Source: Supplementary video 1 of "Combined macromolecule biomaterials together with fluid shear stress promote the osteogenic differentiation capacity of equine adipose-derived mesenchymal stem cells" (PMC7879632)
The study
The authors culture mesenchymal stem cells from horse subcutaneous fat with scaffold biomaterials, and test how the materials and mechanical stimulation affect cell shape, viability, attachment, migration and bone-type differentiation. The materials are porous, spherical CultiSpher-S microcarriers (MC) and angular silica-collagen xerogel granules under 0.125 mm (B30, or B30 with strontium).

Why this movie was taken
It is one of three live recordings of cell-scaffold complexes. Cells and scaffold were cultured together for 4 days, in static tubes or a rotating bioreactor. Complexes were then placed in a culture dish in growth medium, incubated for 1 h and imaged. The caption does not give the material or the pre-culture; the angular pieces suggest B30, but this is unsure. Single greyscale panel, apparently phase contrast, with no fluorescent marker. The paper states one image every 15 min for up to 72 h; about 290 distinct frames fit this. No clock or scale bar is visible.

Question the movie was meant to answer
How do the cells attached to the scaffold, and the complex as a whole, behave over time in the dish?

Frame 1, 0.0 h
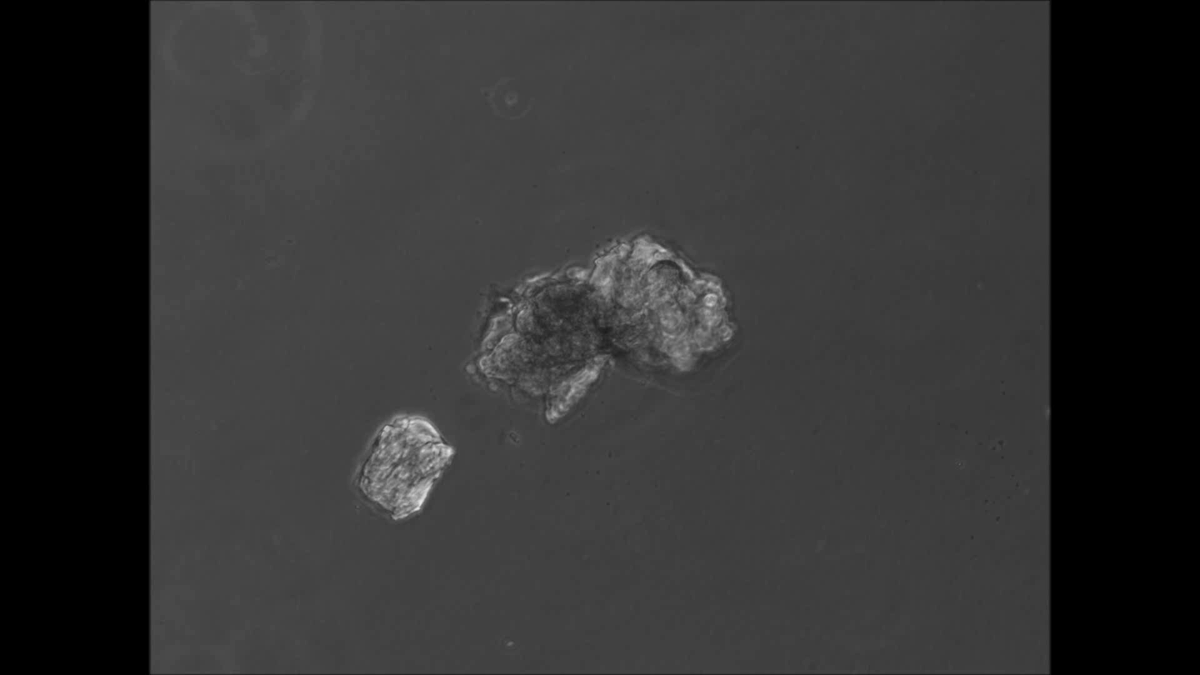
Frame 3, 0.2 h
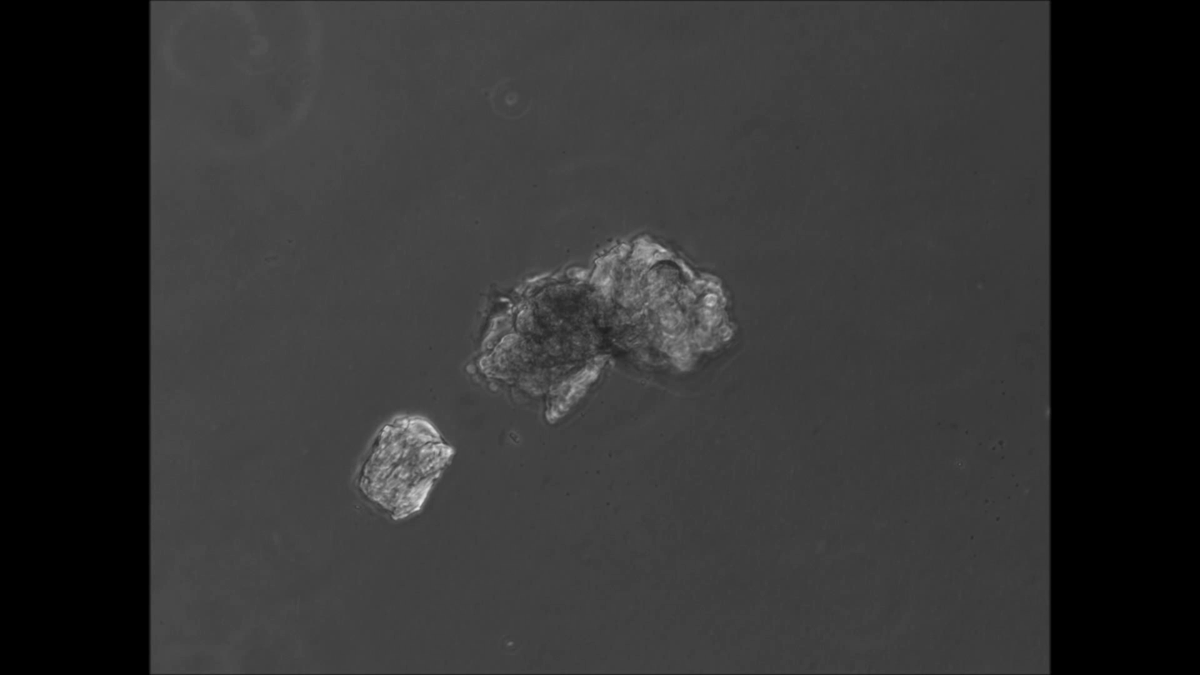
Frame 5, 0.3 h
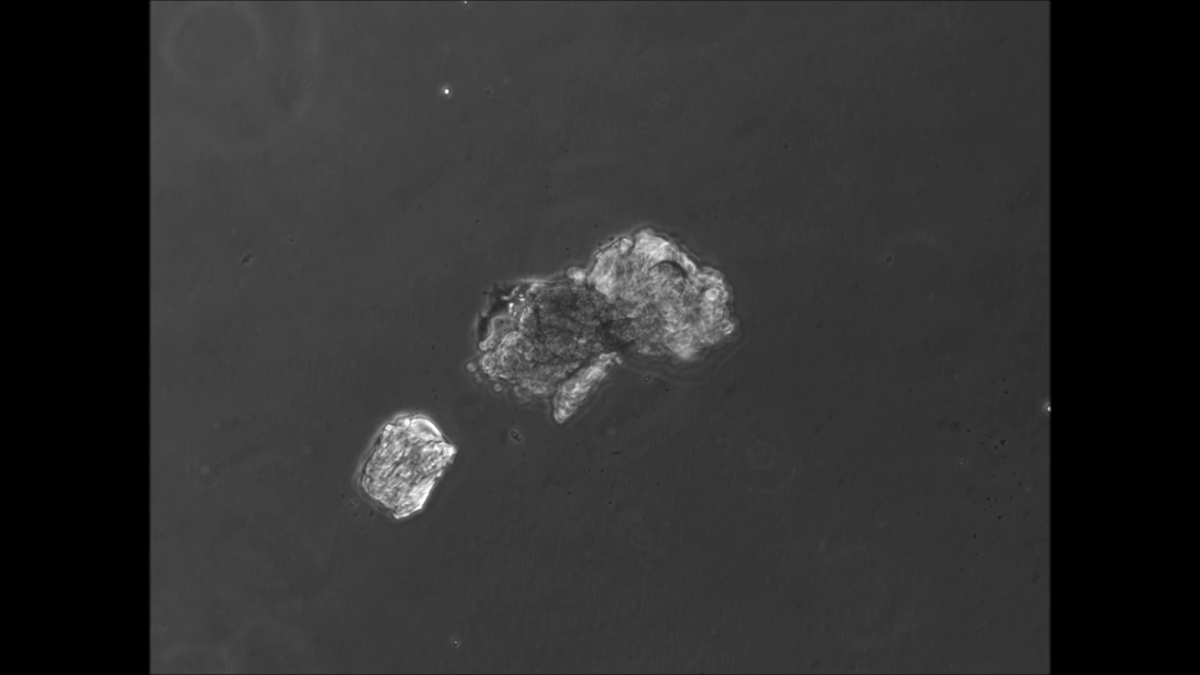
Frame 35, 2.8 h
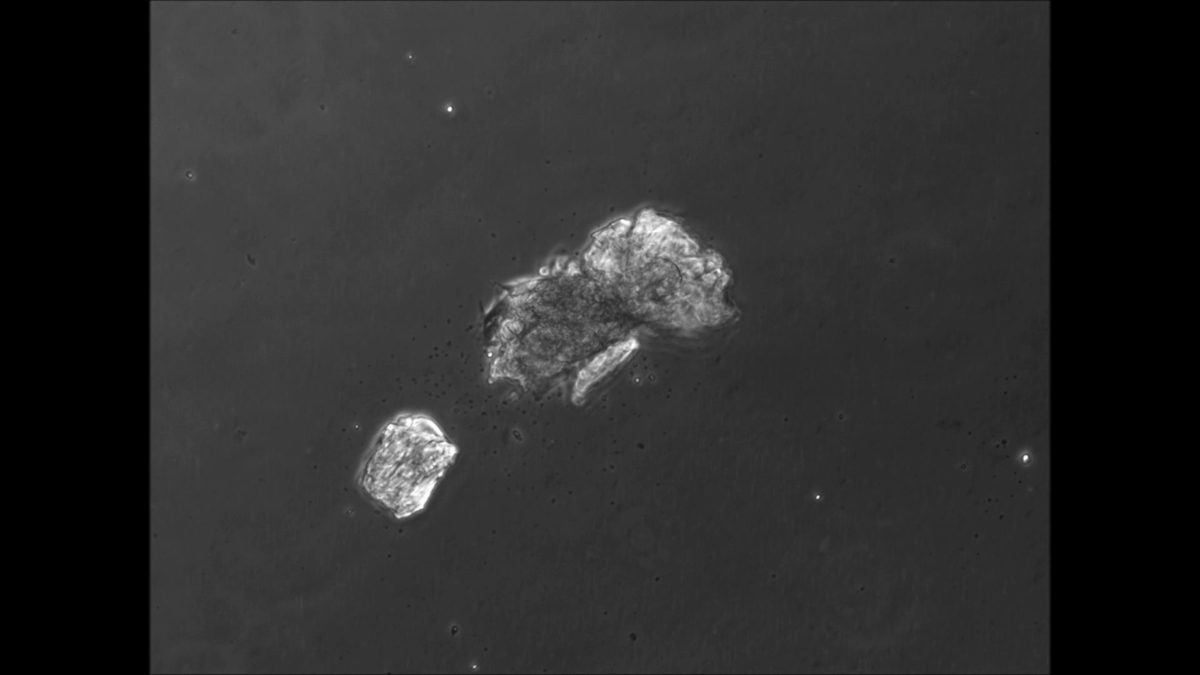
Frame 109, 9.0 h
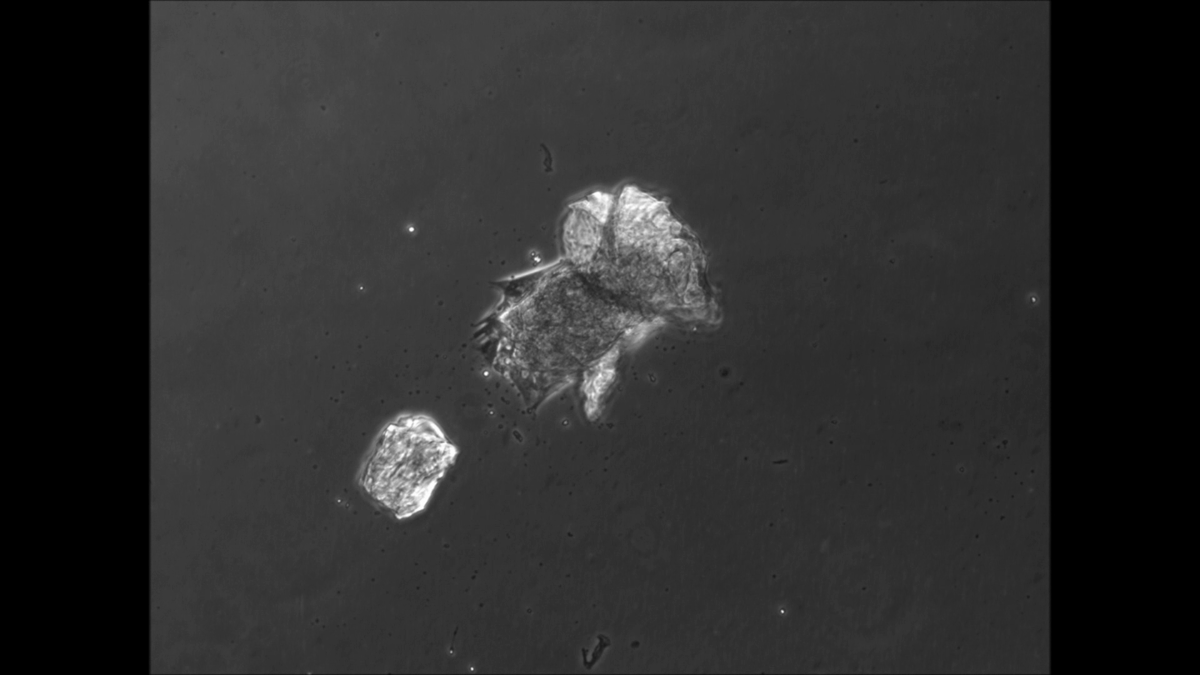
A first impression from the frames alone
The scaffold moves toward the cell-poor side of its own outgrowth. Seen: the larger lobe travels about one granule width in all, first toward the notch side and then away from the captured granule. Its bright tip still juts beyond the skirt at 72 h, while the broadest cell sheet lies behind and beside it. Notes 7 to 10 describe the steps but not this overall paradox. Known: cells anchored to the dish usually pull a load toward themselves. Inference: cells may carry the granule on their upper surface like a conveyor, push it as they fill the space behind it, or pull from hidden cells under the tip. Tipping of an angular granule could add to the displacement.

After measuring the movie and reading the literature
A scaffold granule pivots away from spreading cells
In one three-day movie, the larger scaffold grain of a stem-cell clump is first drawn into the clump, and then swings about one flank, seems to tip flatter, and so shifts a short way toward the side where the fewest cells have spread.

No test of force or height is possible from this movie, so everything below about cause is inference, and it concerns one granule in one movie.

The first reader saw the larger lobe move toward the cell-poor side of its own outgrowth. The motion is real: the background is still to within a pixel after about frame 147. The stated direction holds for one of two stages.

From 4 to 36 h the lobe travels about 85 px west and slightly north, and in 0 of 6 windows does it move away from the centre of the outgrowth. This looks like a clump drawing its two parts together.

From 37 to about 57 h the lobe moves away from the centre of the outgrowth in 8 of 8 windows. But this is mainly a swing. The granule turns 32 degrees about a point on its right flank that stays nearly fixed in the first two intervals; tracked points move 18 to 80 px; and the image stretches 1.23 times along one axis only. An angular granule pivoting on one flank and tipping flatter would look like this. Because the clump always lay to its south and south-west, dispersal had to leave the broadest sheet there, which removes most of the paradox. Pivoting does not explain all of it: at frames 561-699 the centre still shifts about 16 px with little stretch and only 9 degrees of turning.

Other loads do not make a rule. The captured satellite moves away from the complex in 3 of 8 windows and toward it in 4. The microcarrier, apparently one object in both other movies, slides away from its cell-rich side in 5 of 23 overlapping windows, then the relation reverses.

The visible cell on the northern shoulder may have helped to start the swing: the tip is fastest around the time that the bridge breaks and then slows, though it does not recoil. I had first overstated this as an unchanged speed.

The source paper passages, Fig. 1 and Additional file 1 report spreading, uptake, re-invasion and area, but no granule motion. Cell-driven translation and rotation of larger particles is known for cells with microgels, and amoebae carry and flip large objects. This is a new case of a known kind. Z-stacks and traction maps under the granule would tell pivoting from carriage.

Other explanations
A. Outward carriage or push by the expanding sheet (first reader). For: the lobe and satellite start within about 2 h of each other (36-38 h) and separate from 221 to 307 px. Against: the satellite moves away from the complex in only 3 of 8 windows, toward it in 4 and sideways in 1; the microcarrier relation reverses; no cell flow under a granule is visible. About 0.15.
B. Pull by visible cells on the NNE shoulder. For: a cell is bridged to the shoulder when motion starts (about frame 451), the tip is fastest (8 px per 8 frames, 459-467) around the break at 465-471, and it then slows to about 3 px per 8 frames. My first draft said the rate was unchanged; that was wrong. Against: no recoil, and northward motion lasts about 17 h more. As starter plausible, as sole cause about 0.1.
C. Hidden pulling cells under tip or flanks. Cannot be seen or excluded. About 0.1.
D. Stage drift or splicing: rejected.

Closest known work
Nearest: PMC13248798 (opened, passages): adherent cells including fibroblasts translate and rotate microgels; substrate-attached cells drive translation, particle-attached cells rotation; cell-free microgels do not move. Same: cell-driven translation plus rotation of loads larger than a cell. Differs: assembly of many soft particles, no direction relative to outgrowth.
PMC6364505 (opened, passages and end section): Dictyostelium clusters carry, flip and upright objects of 100-250 um. Same: collective moving and flipping of large flat loads. Differs: chemotactic amoebae.
Not opened, abstract only: PMC5691206 (aggregates spread and take up microparticles); PMC6995242 (microcarrier spheroid dispersion assay).
What is left as new: only the direction, one granule ending up on the poorly covered side of its own outgrowth. Nine title/abstract searches found no report of it, which is weak evidence.

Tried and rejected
Stage drift. My own earlier claim that the tip kept its speed after the NNE bridge broke: it slows by more than half. Two loads driven apart as a general pattern: the satellite goes away in only 3 of 8 windows. Cumulative patch registration in Additional file 4 was swamped by moving cells, replaced by modal patch shift, with 10-46% of patches agreeing per step. The mask's topmost point merged with neighbouring cells, so point tracks were used. Left-lobe and right-corner tracks were weak (minimum correlation 0.45-0.53) and are not relied on; the lobe-centre track also falls to 0.59.

